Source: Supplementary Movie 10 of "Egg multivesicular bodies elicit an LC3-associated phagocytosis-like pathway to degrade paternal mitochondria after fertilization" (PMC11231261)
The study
The authors use live and fixed imaging of early fertilized Drosophila melanogaster eggs to study what happens to the father's mitochondria after the sperm enters the egg. The fly sperm tail is about 1.8 mm long and contains one long cylindrical mitochondrion, the mitochondrial derivative (MD).

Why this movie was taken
It follows lysosomes and the MD together in a living egg. The egg carries the lysosome marker GFP-LAMP1, expressed ubiquitously (tub-GFP-LAMP1; shown in magenta). The father's sperm carry tdTomato targeted to the mitochondrion (red-MD; shown in green). No mutation or treatment is described. Left: LAMP1 alone (top) and MD alone (bottom). Right: merge. The dashed line is not explained; it probably marks the edge of the egg's anterior end. Spinning-disc confocal; eggs for this kind of imaging were collected 0-15 min after laying. The printed clock (hh:mm:ss) runs from 0:00:00 to 0:55:00. Frame interval and scale bar length are not known for this movie.

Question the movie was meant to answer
Where are the lysosomes relative to the sperm MD, and does either signal change over time?

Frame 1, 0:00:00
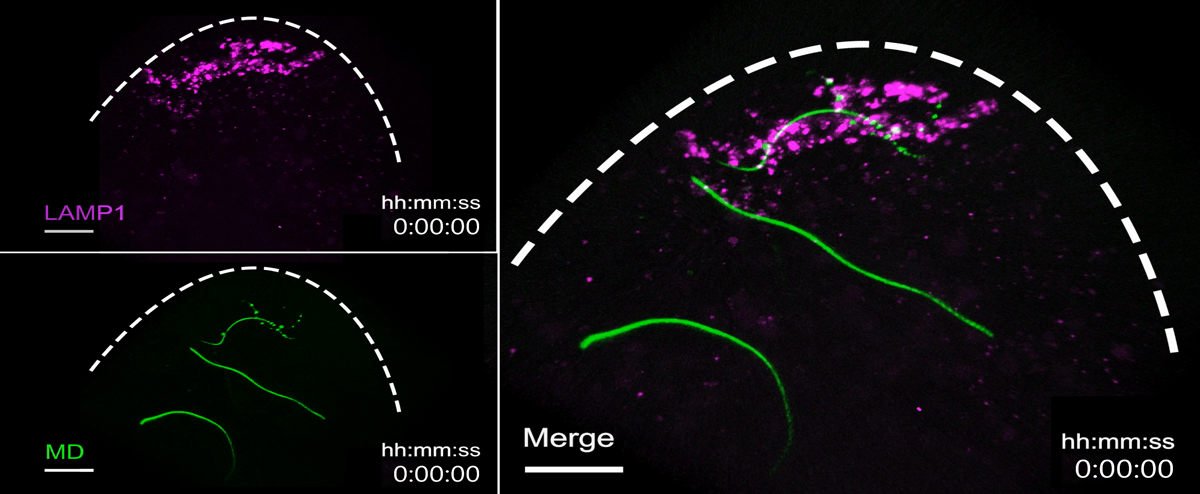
A fly egg takes in almost the whole 1.8 mm sperm, which in other work enters through the micropyle at the anterior tip, so the father's single giant mitochondrion ends up coiled in the front of the egg. The egg normally destroys it, which contributes to maternal inheritance of mitochondria. Earlier work showed egg-derived endocytic and autophagy-related vesicles gathering on the MD and breaking it up. LAMP1 sits in the membrane of late endosomes and lysosomes, the acidic compartments that could finish the digestion, so this movie asks whether they meet the MD and what follows.

The egg's lysosomes are already unevenly distributed: most LAMP1 vesicles crowd into a band beneath the anterior tip, with only sparse puncta in the deeper cytoplasm. The MD stretch running through that band is thin and ends among separate tdTomato dots, some overlapping LAMP1, so breakdown there has probably begun. The two deeper stretches remain thick and smooth, with LAMP1 vesicles only near the anterior end of one. The three stretches may be parts of one coil leaving the imaged depth rather than severed pieces. The difference suggests local degradation where lysosomes are dense, but one frame cannot show whether lysosomes cause it or gather afterwards.

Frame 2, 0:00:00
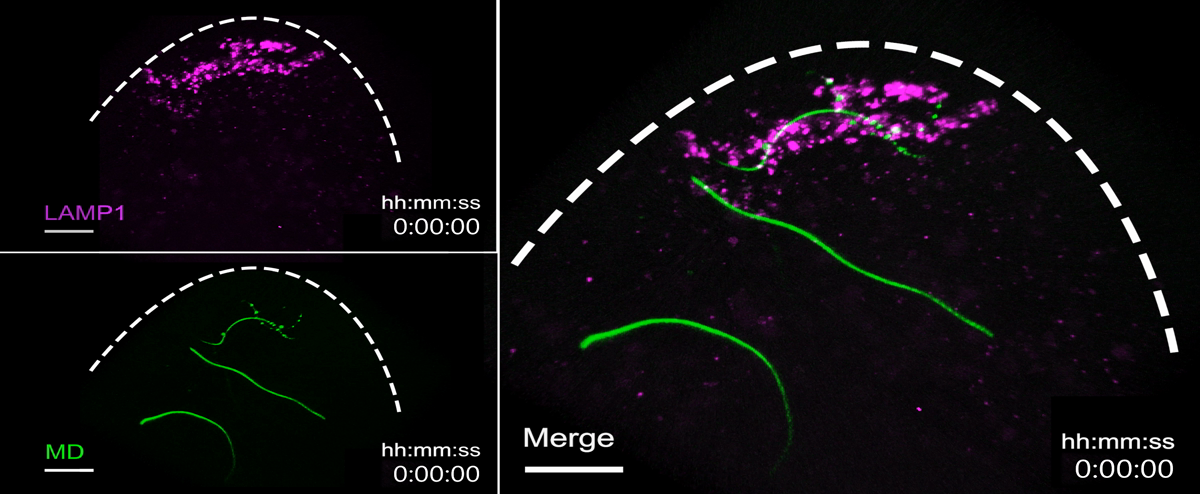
The egg shows no change because no time has passed: the clock still reads 0:00:00, and both the MD and the LAMP1 vesicles are exactly where they were. This says nothing yet about how stable the MD is or how fast lysosomes move.

One detail does bear on the mechanism. The tdTomato dots near the anterior tip are not scattered at random. Several lie in short rows, some continuing the line of the thin MD stretch, and that stretch also carries a swelling along its length. This pattern would fit a tube that beads and then breaks up in place, with the pieces not yet dispersed, though a thin MD weaving in and out of the imaged depth could also look dotted. Later time points can separate the two: true fragments should drift apart or fade, and the deeper, smooth stretches should bead in turn if breakdown spreads.

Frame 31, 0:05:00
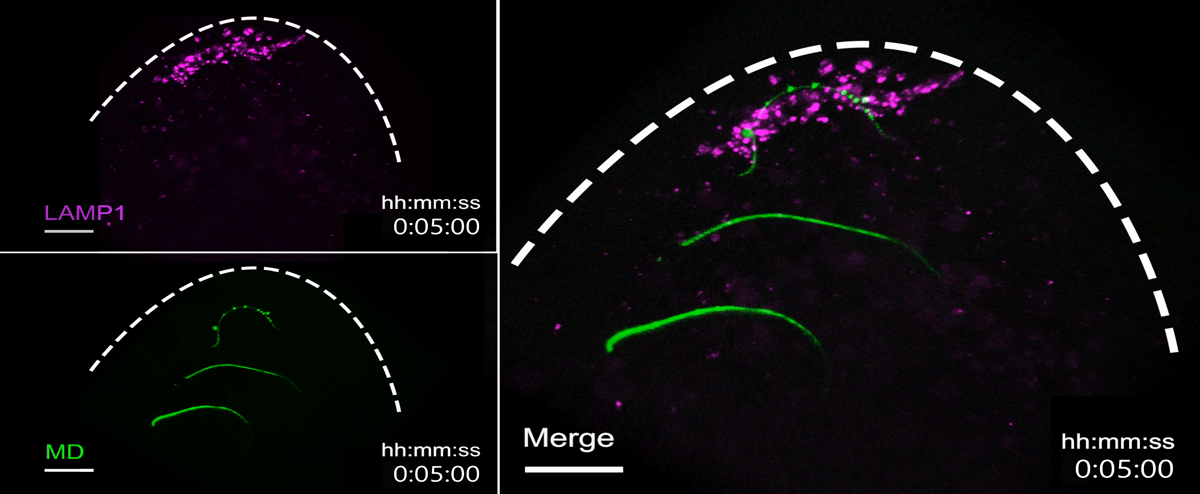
The MD is breaking up further where it lies among the egg's lysosomes. Five minutes ago the crest of the anterior stretch was a fairly smooth tube; now it is a faint thread joining separate tdTomato beads, with a larger swelling where it bends through a LAMP1 cluster. The row of dots on its far flank still follows the line of the tube, so fragments probably stay held in place, perhaps by surrounding vesicles or remaining tail structure. Beading of a previously smooth part makes a tube merely weaving through the imaged depth less likely.

The deeper stretches remain smooth, so breakdown is still local. They have shifted and bent, probably carried by cytoplasmic flow, though a change in imaged depth could contribute and their identity is not certain. The LAMP1 band is now narrower and nearer the anterior edge, and few vesicles remain by the middle stretch, so that earlier proximity was not lasting recruitment. Several dots near the tip are gone, either degraded or out of view.

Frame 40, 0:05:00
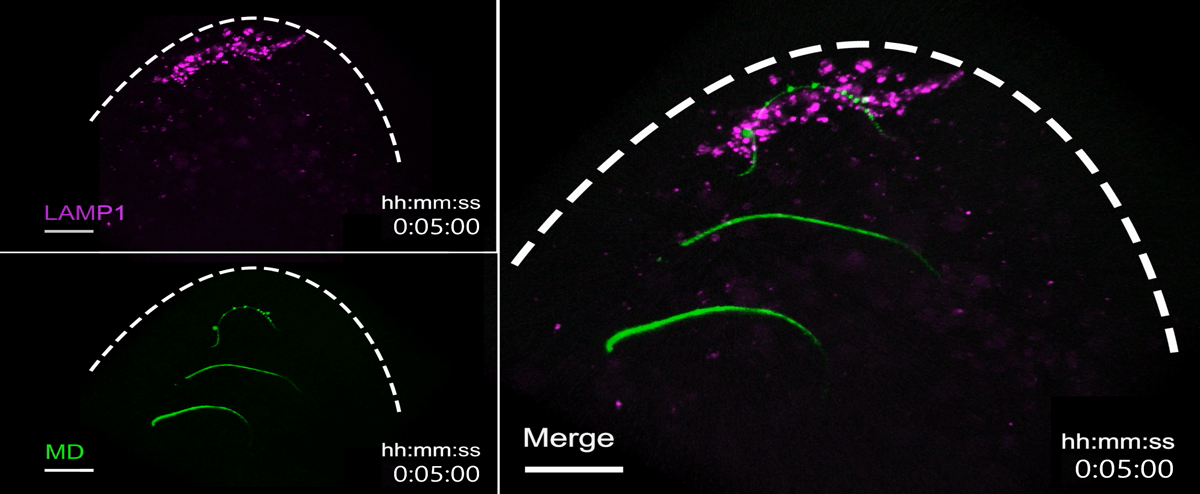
The egg has not visibly changed, because the clock still reads 0:05:00 and this is the same time point. The held image therefore says nothing about how firmly the MD fragments are anchored or how fast lysosomes move.

Contact between lysosomes and the MD looks uneven even inside the LAMP1 band. Some tdTomato beads on the far flank overlap LAMP1, while several beads along the crest sit beside vesicles rather than clearly within them. Beading may therefore come before engulfment by lysosomes, though overlap at this resolution cannot show whether a bead is inside a vesicle. Since tdTomato tolerates moderate acidity, a bead could also stay bright for a while after delivery.

One separate tdTomato dot lies just beyond the end of the middle stretch, away from the dense lysosomes. It could be an early fragment, or a piece of the same tube dipping into the imaged depth.

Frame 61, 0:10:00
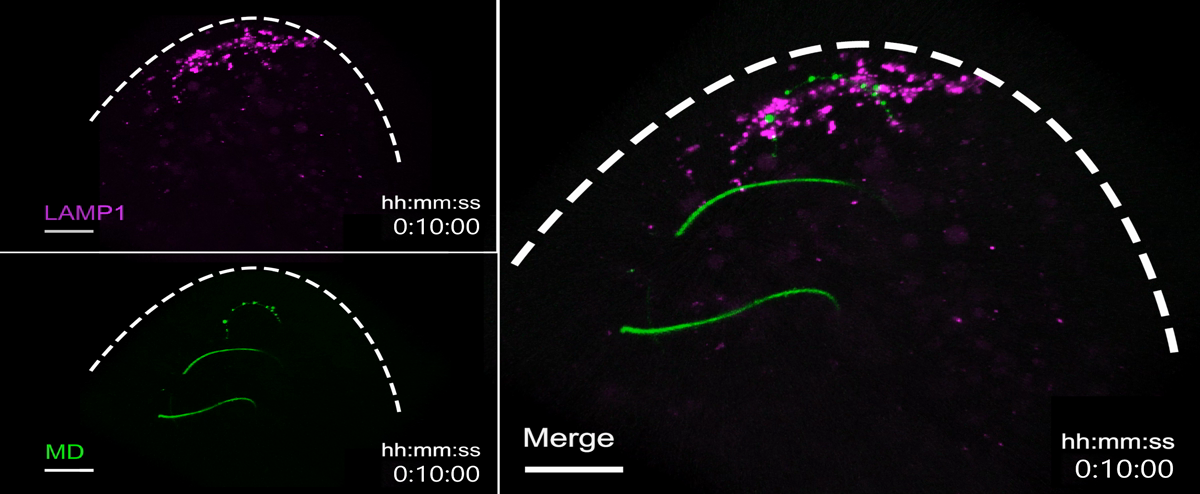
The anterior MD is losing tdTomato from its thin parts while its beads persist. The thread joining the crest beads is dimmer but can still be followed from bead to bead, so they are not yet clearly separate fragments. The smooth tail below the large swelling is now a few faint dots, leaving the swelling as an almost isolated round body among LAMP1 vesicles. The beads keep their order along the old arc even though the arc has shifted slightly, as expected if the thread, the axoneme or surrounding vesicles still hold them. The thin links probably fade first because their contents retract into beads or are degraded. Loss from the imaged depth could explain part of the tail's fading.

Several crest beads still lie at the edge of the LAMP1 band, so beading does not seem to need visible engulfment by lysosomes. The middle stretch now lies closer to the band, and a few LAMP1 vesicles reach or touch it. It remains smooth, so brief contact is not enough for visible breakdown. The deepest stretch is thinner and S-shaped but unbroken, probably through movement or a change in depth.

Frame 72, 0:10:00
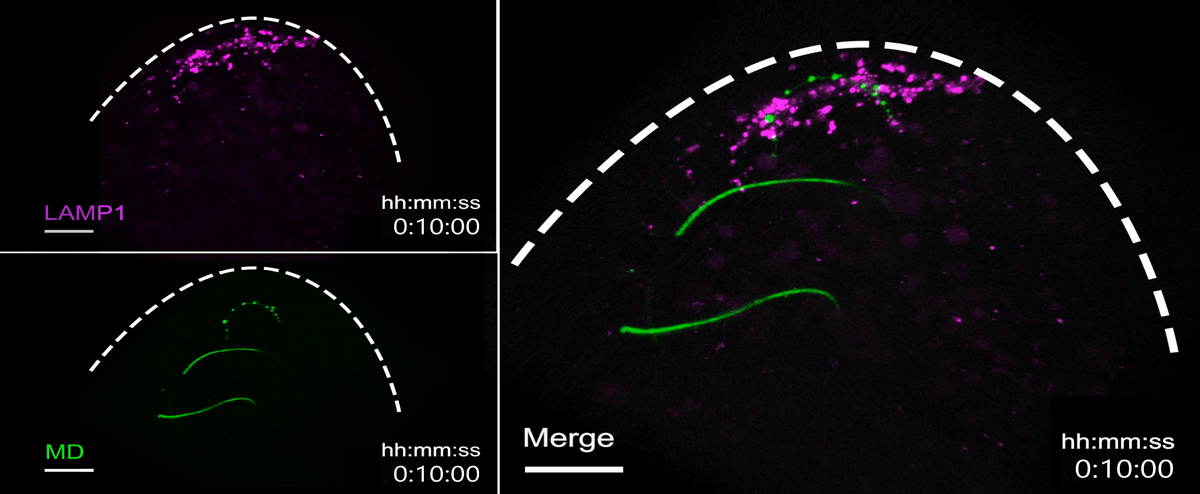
The egg shows no change, because the clock still reads 0:10:00. This hold cannot tell us whether the fragments are anchored or whether the deeper MD is stable.

The ends of the deeper stretches do help explain how the MD is arranged. The middle stretch does not stop abruptly: its tdTomato signal dims gradually into a faint, curving continuation, and the hooked end of the deepest stretch also fades out. Ends like these fit an intact coil leaving the imaged depth, unlike the compact, separate beads near the anterior tip. This favours the earlier idea that the deeper stretches are not severed pieces, although their connection is not visible.

The deeper cytoplasm also contains large, dim round bodies in the LAMP1 channel. They may be yolk granules, seen through autofluorescence or some LAMP1 on their membranes, so they should not be counted as lysosomes gathering on the MD.

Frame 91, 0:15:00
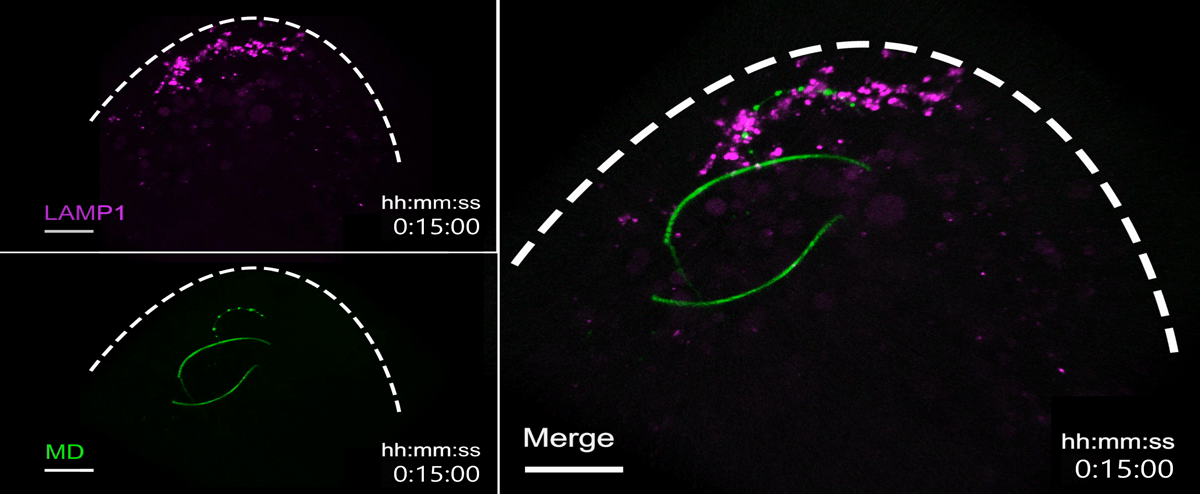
The anterior MD is still being lost, and the first hint of beading has appeared deeper in the egg. The large swelling, which overlaps a LAMP1 cluster, is smaller and has lost roughly 40% of its tdTomato signal in five minutes, as expected if lysosomes are digesting it, although a shift in depth could do the same. Most far-flank dots have gone, while the crest beads keep their order, so the fragments still seem tethered.

The two deeper stretches have drawn together and the deepest has bent toward the tip, probably carried by cytoplasmic flow. The middle stretch now shows more of its length, and its flank is grainy. A faint dotted thread runs from there to the deepest stretch. It looks like a link, but at 0:10:00 a similar thread already crossed the deepest stretch near its end without joining the middle one, so it may be another part of the coiled tail passing by. The graininess could be early beading with few lysosomes nearby, or a tube leaving the imaged depth. Where LAMP1 vesicles touch the middle stretch, it remains continuous.

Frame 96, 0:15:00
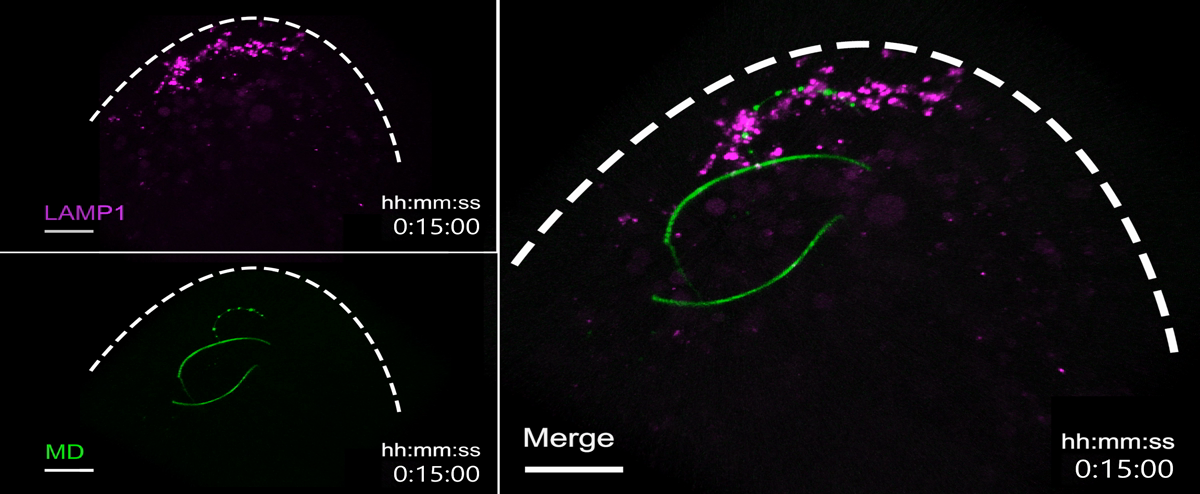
The egg shows no change, because the clock still reads 0:15:00, so this hold says nothing about how fast the MD is lost or whether the deeper stretches are stable.

The crest fragments do suggest how the tube divides. The tdTomato beads sit at fairly even intervals along the old arc, and a very faint thread still links them. The beads could therefore still share membrane, which would help explain their preserved order. Regular spacing would fit a tube whose membrane pearls once its internal support weakens, or one pinched at intervals by surrounding vesicles. LAMP1 vesicles are clustered irregularly and do not match the bead spacing, so lysosomes alone probably do not set it. Vesicles without LAMP1 would be invisible here.

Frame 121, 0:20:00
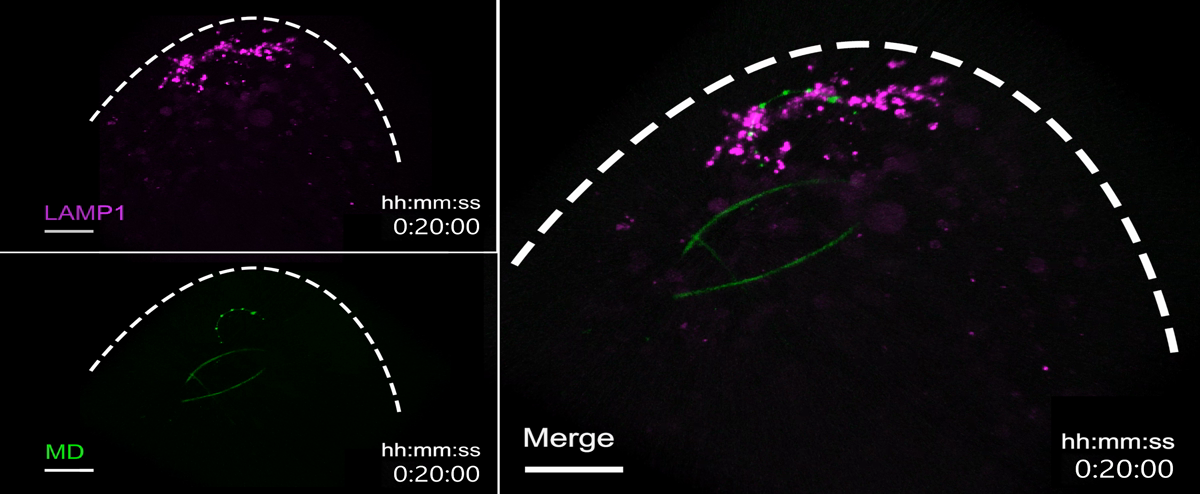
Both deeper MD stretches have dimmed together, to about 40% of their brightness five minutes ago, and a shared shift out of the imaged depth is the likeliest cause. They have also straightened and moved away from the lysosome band, so the middle one has lost its contacts with it. Dimming without dense lysosomes nearby argues against local lysosomal digestion. General bleaching is unlikely because the anterior tdTomato beads stay bright. Slow loss of tdTomato from an intact tube remains possible: in another egg of this study, MD stretches that stayed smooth and in place also faded, though bleaching is not excluded there. Both stretches remain continuous, and the grainy flank has not become separate beads, so the earlier hint of beading there is not supported.

The thin thread now crosses the middle stretch short of its tip, then crosses the deepest one and fades out beyond it. It is therefore probably another part of the tail passing by, not a link between the two.

Near the tip, the beads keep their order and a faint thread still links them along the crest, supporting incomplete separation. Several overlap or border LAMP1 clusters yet persist, so any digestion there is slow; the swelling has shrunk further and the far end of the row has faded.

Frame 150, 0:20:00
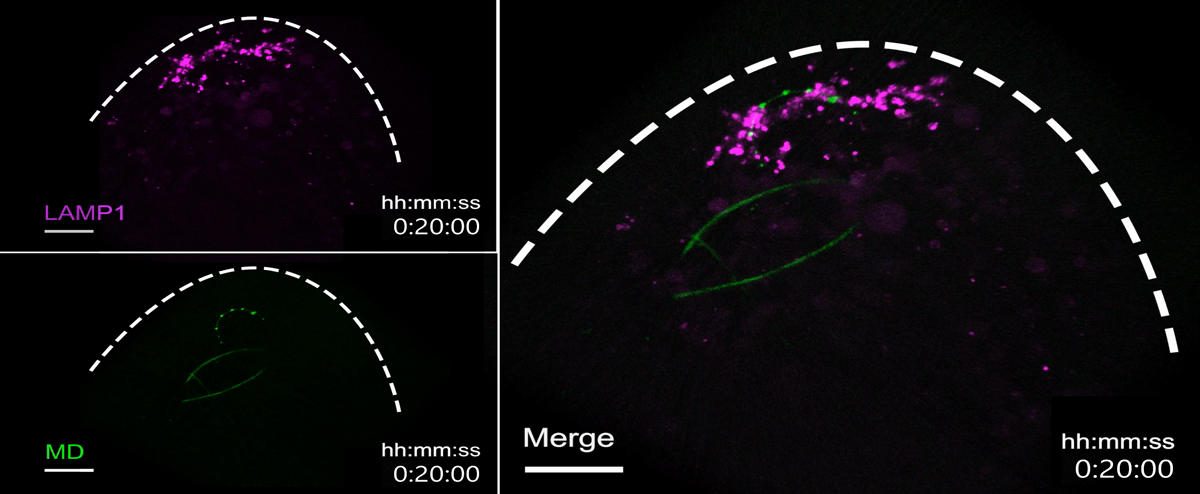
The egg shows no change, because the clock still reads 0:20:00, so this hold says nothing about the stability of the deeper MD or of the anterior beads.

The deeper MD is not entirely free of lysosomes. A small LAMP1 punctum sits beside the middle stretch, close to where the thin thread crosses it. The tube is continuous there, so one neighbouring vesicle is again not enough for visible breakdown. The larger, dim body near the same stretch is probably yolk.

A few very faint tdTomato specks also lie in the deeper cytoplasm, away from the main stretches. Similar specks were present just inside the middle stretch five minutes ago, so they are probably real small objects: MD fragments, parts of the tail grazing the imaged depth, or weakly autofluorescent bodies of the egg. Unlike the anterior beads, they form no clear row, so they are poor evidence that breakdown has spread.

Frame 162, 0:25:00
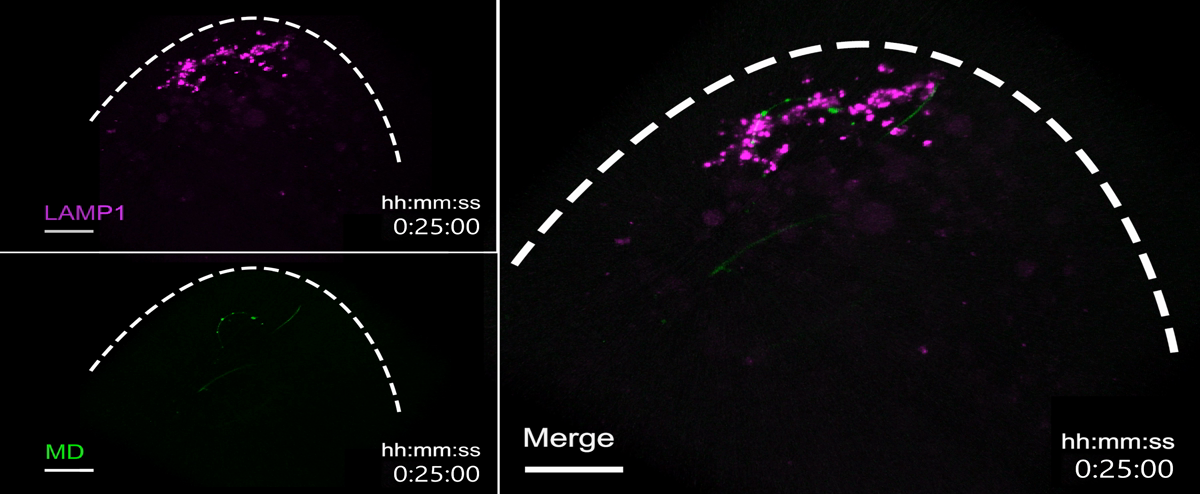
The egg has moved much of the MD out of the imaged depth and brought another part in. The deepest stretch has faded to a barely visible trace that keeps its curve but lies farther from the tip, and the middle one is faint, recognizable by the fork where the thin thread crossed it. A new, smooth stretch has appeared at the far-flank end of the LAMP1 band. A long tube cannot form anew, so this must be existing tail carried in by cytoplasmic flow or a focus shift. The deepest stretch, still traceable without beads, should not be counted as destroyed.

The new stretch is informative because it lies against a dense LAMP1 cluster yet remains continuous. Dense lysosomes nearby are thus not enough for immediate breakdown, although it may have arrived only recently. Meanwhile, the crest beads keep their order, with the brightest bordering LAMP1 vesicles. A thread of tdTomato still joins those on the swelling side and runs on through the LAMP1 cluster where the swelling lay, so some MD persists even among dense lysosomes. Fragmentation seems specific to that anterior segment, perhaps because it was attacked earlier.

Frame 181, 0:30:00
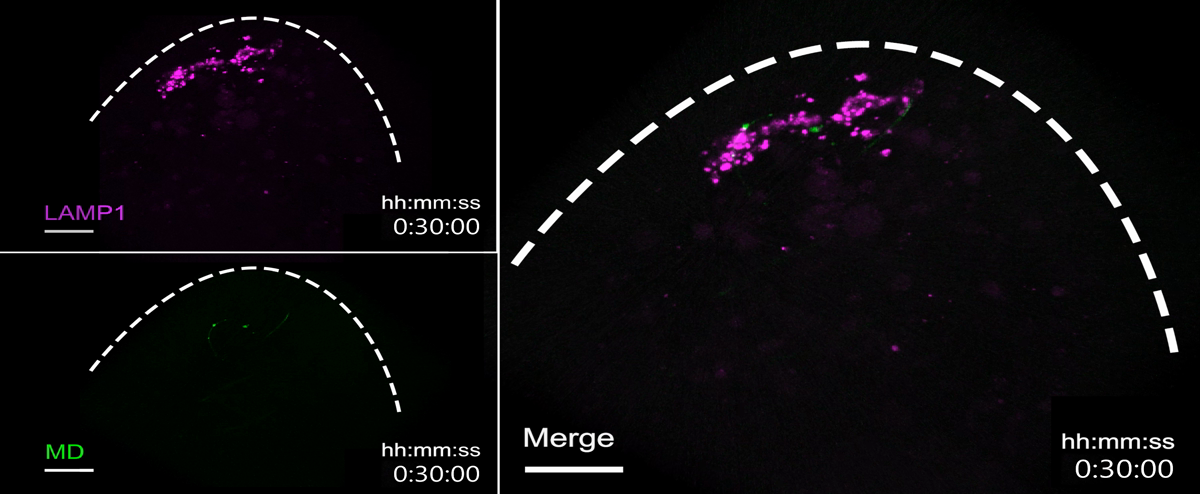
The anterior MD is losing tdTomato from its thin parts, while its largest beads persist. The thread has gone from most of the crest and a small crest bead has faded, but the bead at the swelling-side LAMP1 cluster is as bright as before and overlaps it more, and the large bead beneath the band stays bright. From that crest bead, a faint line can still be followed through the cluster and a short way beyond, so this part of the tube is thinned rather than fully broken up.

The smooth stretch that appeared five minutes ago at the other end of the band still lies against its LAMP1 cluster, but is dimmer and slightly grainy. Its curve and partners are preserved, which suits early breakdown beside lysosomes, though a small focus shift could do the same. If it beads next, my idea that fragmentation is specific to the crest segment would weaken.

The lysosomes have drawn into tighter clusters, especially on the swelling side, perhaps by gathering on remnants or through cytoplasmic flow. Both deeper stretches are now faint traces that keep their curves, with no dense lysosomes nearby, so they have probably moved mostly out of the imaged depth.

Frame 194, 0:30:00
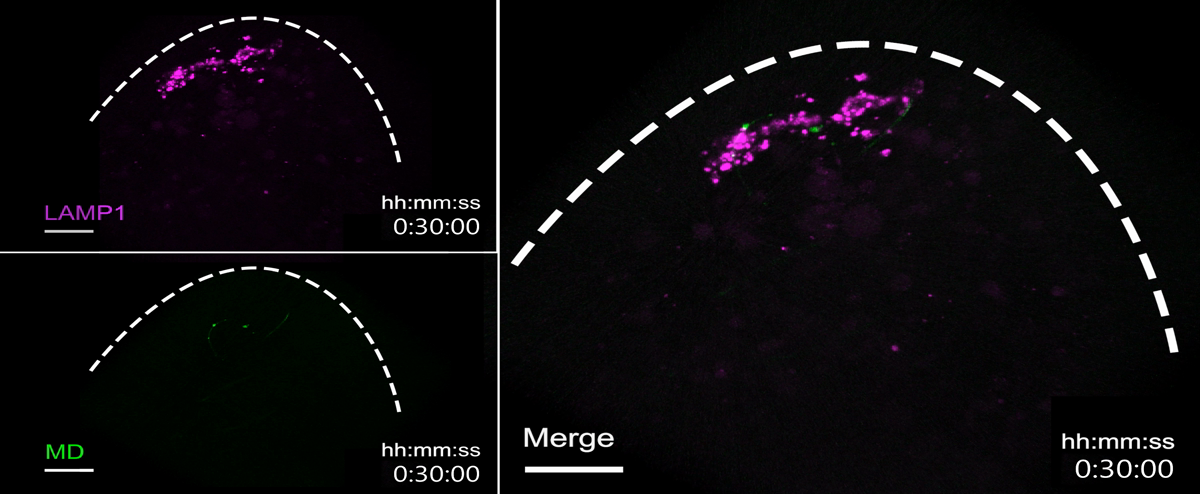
The egg shows no change, because the clock still reads 0:30:00, so this hold cannot show whether the smooth stretch beside its LAMP1 cluster is starting to bead.

The swelling-side cluster does show that MD remnants differ in their contact with lysosomes. One small tdTomato spot coincides with LAMP1 inside the cluster, as a fragment taken into a lysosome would. But it sits on the faint line of MD that enters and leaves the cluster, so it may instead be a bead still on the tube, with a vesicle above or below it. Beyond the cluster the line runs through cytoplasm with almost no LAMP1 signal. If it is thinned MD rather than tube at the edge of the imaged depth, material is being lost outside visible lysosomes too, perhaps through earlier endocytic or autophagy-related vesicles that carry little LAMP1.

The middle stretch is brightest as a short, faint streak in the deeper cytoplasm, but a trace of its full curve remains, with no lysosomes gathered around it. This fits a tube leaving the imaged depth rather than being digested.

